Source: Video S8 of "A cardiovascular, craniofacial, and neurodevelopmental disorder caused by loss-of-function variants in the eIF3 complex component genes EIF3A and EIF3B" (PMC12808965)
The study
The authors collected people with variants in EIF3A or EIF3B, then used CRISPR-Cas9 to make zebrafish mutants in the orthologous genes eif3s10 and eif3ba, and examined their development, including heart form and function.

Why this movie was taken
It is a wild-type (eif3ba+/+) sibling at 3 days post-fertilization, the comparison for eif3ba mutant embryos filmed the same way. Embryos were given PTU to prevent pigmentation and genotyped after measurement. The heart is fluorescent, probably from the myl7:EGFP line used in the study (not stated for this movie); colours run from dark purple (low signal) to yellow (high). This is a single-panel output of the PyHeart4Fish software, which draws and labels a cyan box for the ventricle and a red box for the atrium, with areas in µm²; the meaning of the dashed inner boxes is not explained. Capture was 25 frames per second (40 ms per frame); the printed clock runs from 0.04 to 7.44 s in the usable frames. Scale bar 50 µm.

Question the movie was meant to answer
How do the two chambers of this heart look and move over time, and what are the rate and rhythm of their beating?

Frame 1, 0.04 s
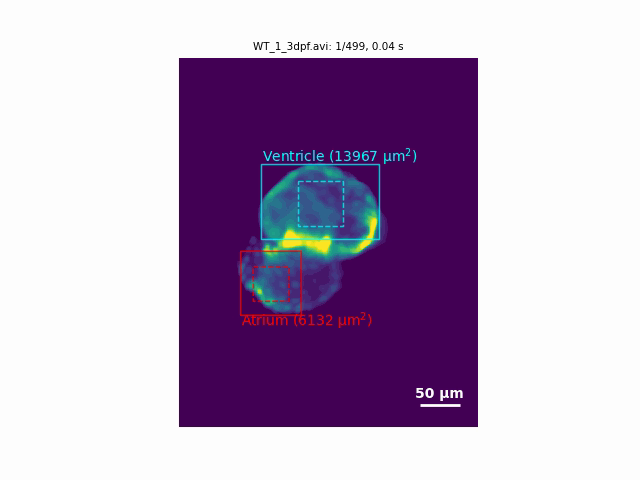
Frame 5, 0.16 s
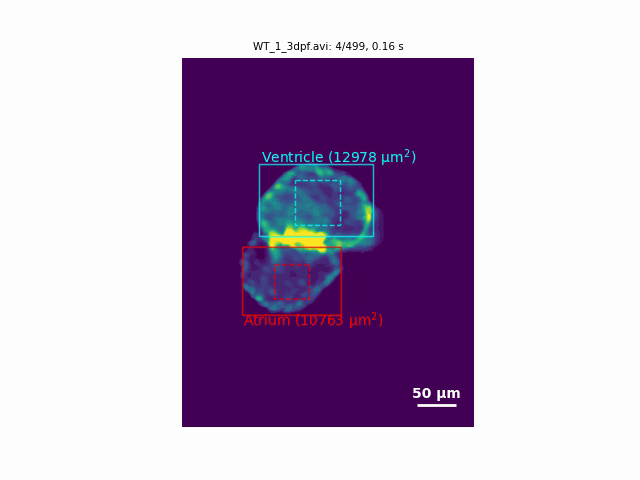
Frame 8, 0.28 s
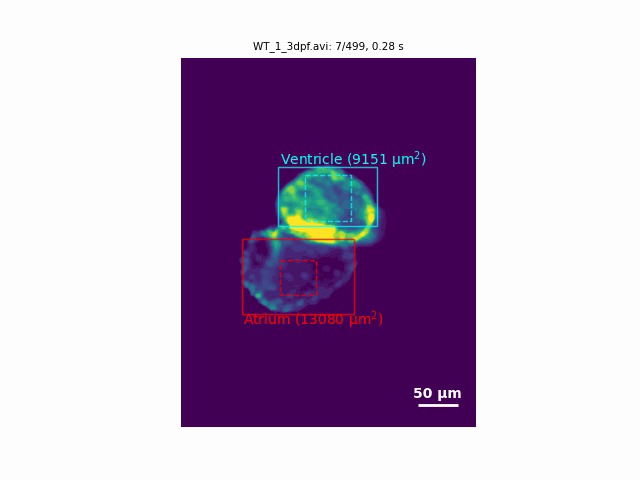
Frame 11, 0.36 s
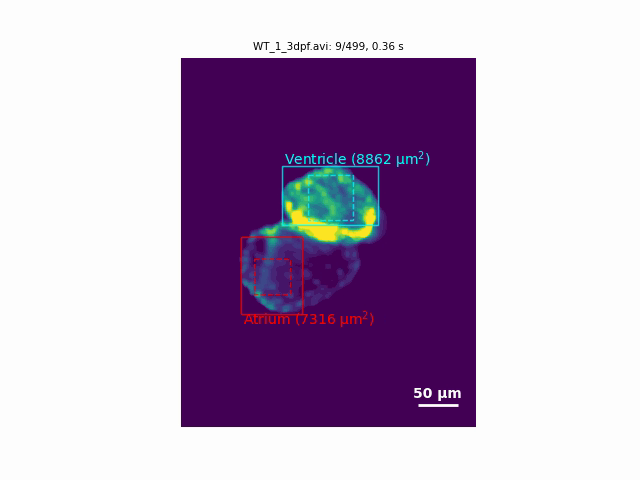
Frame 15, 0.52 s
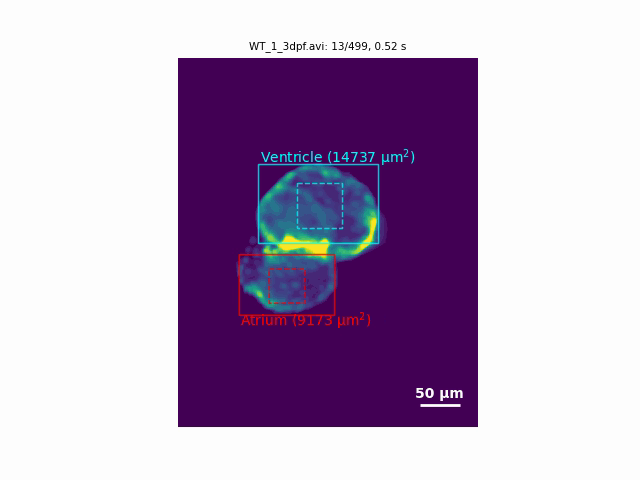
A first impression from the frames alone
One ventricular wall brightens and dims out of step with the rest of the ventricle. This wall forms a long bright crescent when the ventricle is filling or full (0.04, 0.52, 1.92, 4.68, 5.12, 7.44 s). It shrinks to a small patch in early systole (0.16, 1.52, 3.84, 4.28 s) and brightens again in late systole (0.36, 1.32, 3.2 s). If reporter brightness tracks muscle shortening, as it seems to elsewhere in this ventricle, this region contracts late and stays contracted while the rest has relaxed and refilled. Slow outflow-end myocardium would fit, since outflow muscle is often activated last, but the region's identity is not shown. Rotation that puts the wall edge-on during filling is the main alternative. The notes only suggested that this wall may relax last. Its fading at the start of systole is the unexplained part.

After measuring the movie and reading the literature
One ventricle wall stays bright into filling
In one healthy zebrafish embryo heart, a short stretch of ventricle wall dims about two camera frames later than the rest of the ventricle on all 43 beats measured; whether this is late-relaxing muscle or the wall turning relative to the camera is untested, and the one other normal heart filmed did not show it.

The reader's observation holds for this one heart. Beating steadily at 131 per minute, it has a stretch of ventricular wall, at the opposite end of the base from the bright band by the atrium, that keeps its own timetable. When the ventricle has refilled and its cavity and upper wall have dimmed, this wall is still a bright crescent. It fades at about 190-220 ms of the phase-sorted beat, near the start of ejection, leaves a small patch, and grows back through systole. Its half-fall follows the ventricle interior by about 85 ms, and it is later on 43 of 43 beats, while the wall just above falls slightly early.

The display saturates, and the crescent is clipped in half the frames. Clipping control regions equally shifts them by only 2-29 ms, so a delay of about two camera frames survives. The rise is only 20 ms late, no later than two other walls. 'Dims late' is what is shown; 'contracts late' is not.

The evidence against a muscle explanation comes first. The decisive tests, 3D tracking and calcium or voltage with contraction blocked, cannot be run on this movie. The visible length of the wall stays at 76-82 px while its brightness changes strongly, so in-plane shortening does not explain it; hidden circumferential shortening was not tested. The only other wild-type heart, in a different view and more saturated, has no such wall: its sectors fall between -24 and +32 ms. The mutants cannot be compared. The outflow identity rests on position and a faint halo that behaved indecisively.

I therefore put geometry slightly ahead: the wall tilting, twisting or shifting in focus as the base descends. Its brightest point shifts along the wall, its apparent width narrows as it dims, and light-sheet work at this age describes rotating wall motion. Against simple sliding, a spot just above barely moves, although that landmark is lost for part of the beat. Late relaxation remains a close rival; it would make the early-systolic fade merely the end of a slow relaxation.

The paper's Figure 4, Figure S7 and searched supplements show whole-chamber traces and mutant morphology, not regional timing. Slowed activation at the outflow end is known from calcium mapping at 36-48 hpf. What is left as new is a description of one wall in one embryo, with its cause open.

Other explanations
1. Late relaxation of outflow-end muscle, about 40%, inferred. For: late on 43 of 43 beats; upper right wall early and lower part late; position at the base at the far end from the AV band, beside a dim halo; slowed calcium activation at the outflow end is published for 36-48 hpf. The fade (about 190-220 ms) would then be the end of a late relaxation. Against: no in-plane shortening; rise hardly late; halo behaviour did not identify an outflow tract; not repeated (0 of 1).
2. Passive stretch of a basal wall at the start of systole, about 7%. It could explain the fade but not persistence through filling; not tested.
3. Saturation, overlay or display artefact as main cause, about 6%. Saturation does lengthen the plateau, but matched clipping cannot produce the delay.

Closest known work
Nearest: PMC2430899 (Chi 2008; passages opened). Calcium mapping shows significant deceleration at the outflow tract at 36-48 hpf, suggested to limit backflow to the bulbus. Same: a late outflow end. Differs: calcium activation, younger stage, no reporter dimming.
PMC8284633 (passages opened): cmlc2:GFP at 3 dpf, four segments (n=7). Contraction more prominent near the apex, relaxation near the atrium and propagating in a rotational manner toward it; slow systole, rapid filling. Same: regional differences and rotation. Differs: wall velocity, and no persistently bright wall in the passages read.
PMC4161048 (passages opened): voltage and calcium; ventricle rapidly spanned after a slow AV canal.
PMC10126419 (passages opened): pyHeart4Fish, chamber-level signals.
Left as new: only the late dimming of one wall in one heart, cause unknown. Seven searches found no report of that. PMC6542601 was not readable.

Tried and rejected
Moving-centroid polar profiles mixed wall regions and gave false lags; replaced by fixed-centre rays. A pixelwise lag map was dominated by wall motion. Halo expansion as an outflow marker: width only about 7-10 px, indecisive. Mutant lag analysis was uninterpretable. Landmark tracking for sliding was partial: landmarks vanish and edge detection fails in the filled phase. Clipping as the full cause was rejected. My earlier draft ranked late relaxation level with geometry; I lowered it because the shortening test and the repeat went against it.

